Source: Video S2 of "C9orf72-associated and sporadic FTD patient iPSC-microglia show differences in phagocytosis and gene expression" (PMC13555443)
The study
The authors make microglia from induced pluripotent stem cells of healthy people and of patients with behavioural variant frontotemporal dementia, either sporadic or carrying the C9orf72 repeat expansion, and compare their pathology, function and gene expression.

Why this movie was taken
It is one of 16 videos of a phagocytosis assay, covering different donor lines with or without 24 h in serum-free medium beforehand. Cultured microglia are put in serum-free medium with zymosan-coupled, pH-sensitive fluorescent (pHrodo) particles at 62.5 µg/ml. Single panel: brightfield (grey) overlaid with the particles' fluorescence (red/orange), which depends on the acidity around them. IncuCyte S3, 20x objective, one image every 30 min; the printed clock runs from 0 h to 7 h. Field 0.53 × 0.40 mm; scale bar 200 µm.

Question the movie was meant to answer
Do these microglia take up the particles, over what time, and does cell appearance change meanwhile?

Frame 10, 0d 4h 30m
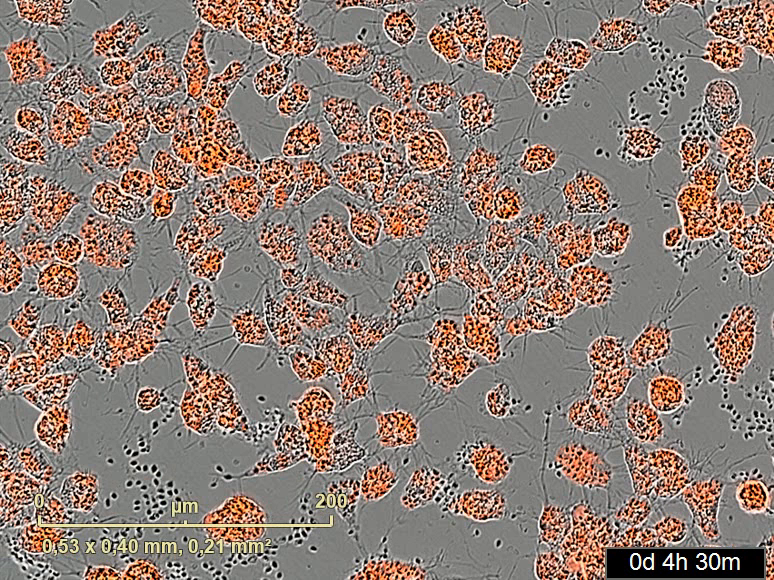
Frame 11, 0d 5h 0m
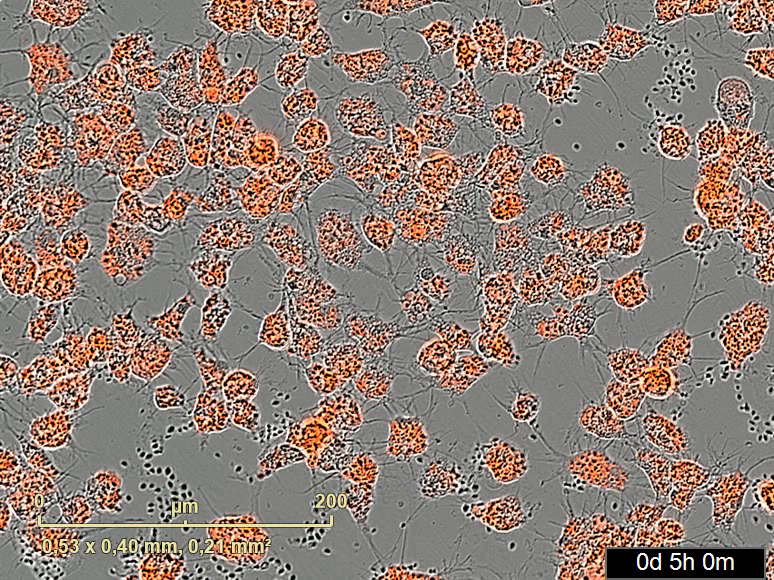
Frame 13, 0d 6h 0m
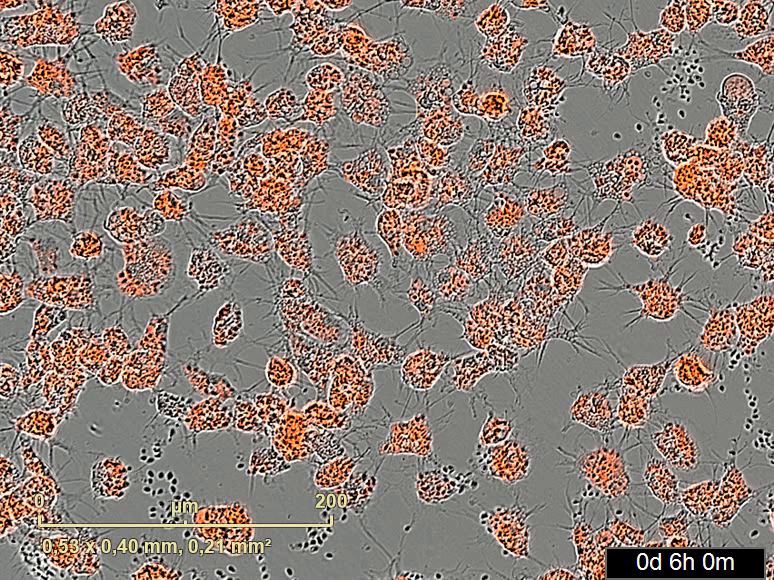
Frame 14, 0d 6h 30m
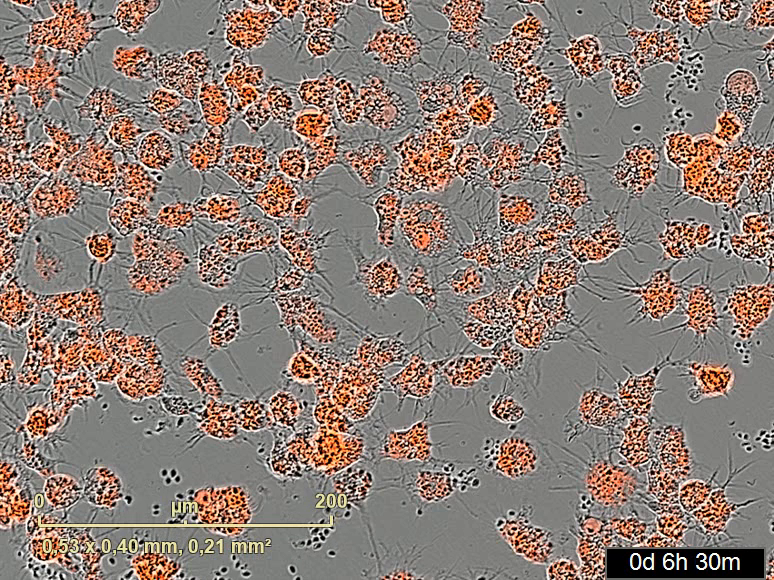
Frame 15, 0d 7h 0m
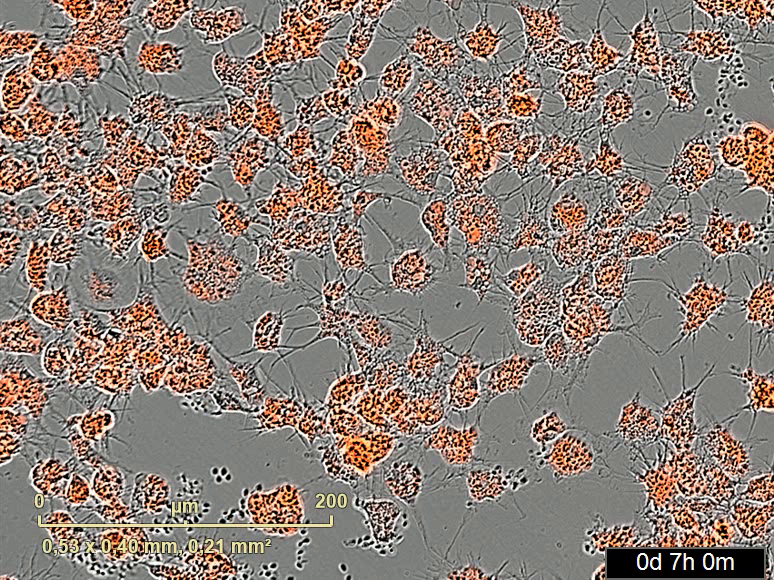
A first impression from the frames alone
A fried-egg cell: very broad thin skirt with a small dim central load. Seen: from 5.5 h a faint, weakly loaded centre becomes surrounded by an almost granule-free, smooth-edged sheet that reaches about 55 µm by 6.5 h and is still present at 7 h. Neighbours are bright, rounded or spiky. Its earlier state is hard to trace because loaded cells occupied that area. Inference: a poorly loaded cell may be freer to spread, or a loaded cell may have lost, digested or de-acidified cargo and then flattened. The pairing of low load with extreme spreading suggests possible competition for membrane or actin between phagosomes and lamella.

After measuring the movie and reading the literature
One flat, lightly fed microglia among crowded neighbours
One microglia carrying few particles became visible as a very thin 'fried-egg' sheet about 50 µm wide after bright material beside it moved off; this shape, and its link to low particle load, has been described before in cultured microglia.

What could not be tested comes first: there is no membrane marker, death dye or dose series, and the images are 30 min apart, so neither the identity of overlapping cells nor any cause can be settled. The case is one cell.

The fried-egg cell itself is real. At 6-7 h a smooth, nearly granule-free sheet surrounds a small dim core at the left edge. It measures about 50 x 53 µm at 6.5 h and 51 x 48 µm at 7 h. The footprint rises from about 1,050 to 2,220 µm² between 6 and 6.5 h, but the first value is partly hidden. Frame 16 repeats frame 15, leaving three independent frames.

The core is lightly loaded. Its disc signal is 30 against a median of 58 for 42 hand-picked neighbours, 5 of which are as dim; its summed signal is below all 42. A cruder automatic reference made it look average, because that mask also covers processes and edges.

Did it empty, or was it never full? Drawn as one object, it seems to lose over half its orange between 4.5 and 5.5 h. Split in two, the dim part stays at 16-24 from 3 to 5 h and 28-35 later, while the bright part stays at 62-82, then joins the loaded cell below, whose area grows by about the missing patch. I read this as two cells, at about 60%. Against that, no dark border separates the parts, and the merged signal is about 20% short. One cell that shed its cargo, or a lysed balloon, remain possible, although the core stays orange while most external beads read near zero.

Competition between phagosomes and lamella is unsupported. None of the 5 equally dim neighbours has such a skirt, nor do four dimmer cells in other movies. Five other movies gave no equal example and two partial ones.

The source paper does not report this. Figure 6 gives whole-well curves and small stills, and the text mentions processes only. Its Figure 5 phalloidin images, without beads, already show large flat cells. An earlier mouse study names a 'fried egg' microglial class with large cytoplasm, no processes, few small debris and no phagocytic cups (PMC9832574). The pairing is thus known; what is left is one human-cell example.

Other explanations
1) One polarised cell that lost, digested, de-acidified or handed over its bright cargo and then flattened. FOR: one polygon over the granular area falls from 62 (frame 10) to 25 (frame 12); graded dim-to-bright profile without a border; missing 20% of merged signal. AGAINST: dim part never falls, and the lower cell's area grows by about the patch. About 20%. 2) Lytic death with ballooning. FOR: smooth convex outline, empty periphery, small core; zymosan is an inflammatory stimulus (established knowledge). AGAINST: core orange does not decay over 1.5 h. No death dye, so not excluded. About 14%. 3) The sheet belongs to a different underlying cell and the core is a fragment on top. AGAINST: core stays inside the sheet in frames 13-15. About 5%. 4) Imaging artefact. AGAINST: three frames, two field positions. Below 1%.

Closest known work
PMC9832574 (opened at passages): mouse microglia in neuron-glia culture sorted into seven morphologies; 'fried egg' cells have a large cytoplasm, no processes, are quite static, contain few small cell debris and showed no phagocytic cups, while round cells are the most phagocytic. Same: shape, name and pairing with low load. Differs: mouse, neuronal debris rather than zymosan, no clear transformation between shapes seen. Left as new: one human iPSC-microglia instance with apparent expansion over 30 min. Abstract only: PMC8536695, TBC1D10C overexpression reduces spreading and raises phagocytosis in macrophages; PMC6427835, galectin-3 and cytoskeleton in amoeboid versus branched microglia. Searches for particle load limiting spreading returned no direct test.

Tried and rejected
Automated load-versus-area test in six movies: 54 objects, some scale-bar, bead or empty patches with negative orange; the texture mask cannot detect the smooth sheet. Its pooled positive correlation (rho 0.38) would speak against competition, but is not trusted either way. Cell masks in a check fused neighbours, so areas were discarded. The texture-mask load reference of a check made the core look average; replaced by 42 hand-picked cells, which are not a random sample. Drift, duplicate frame and field-wide brightness checked.

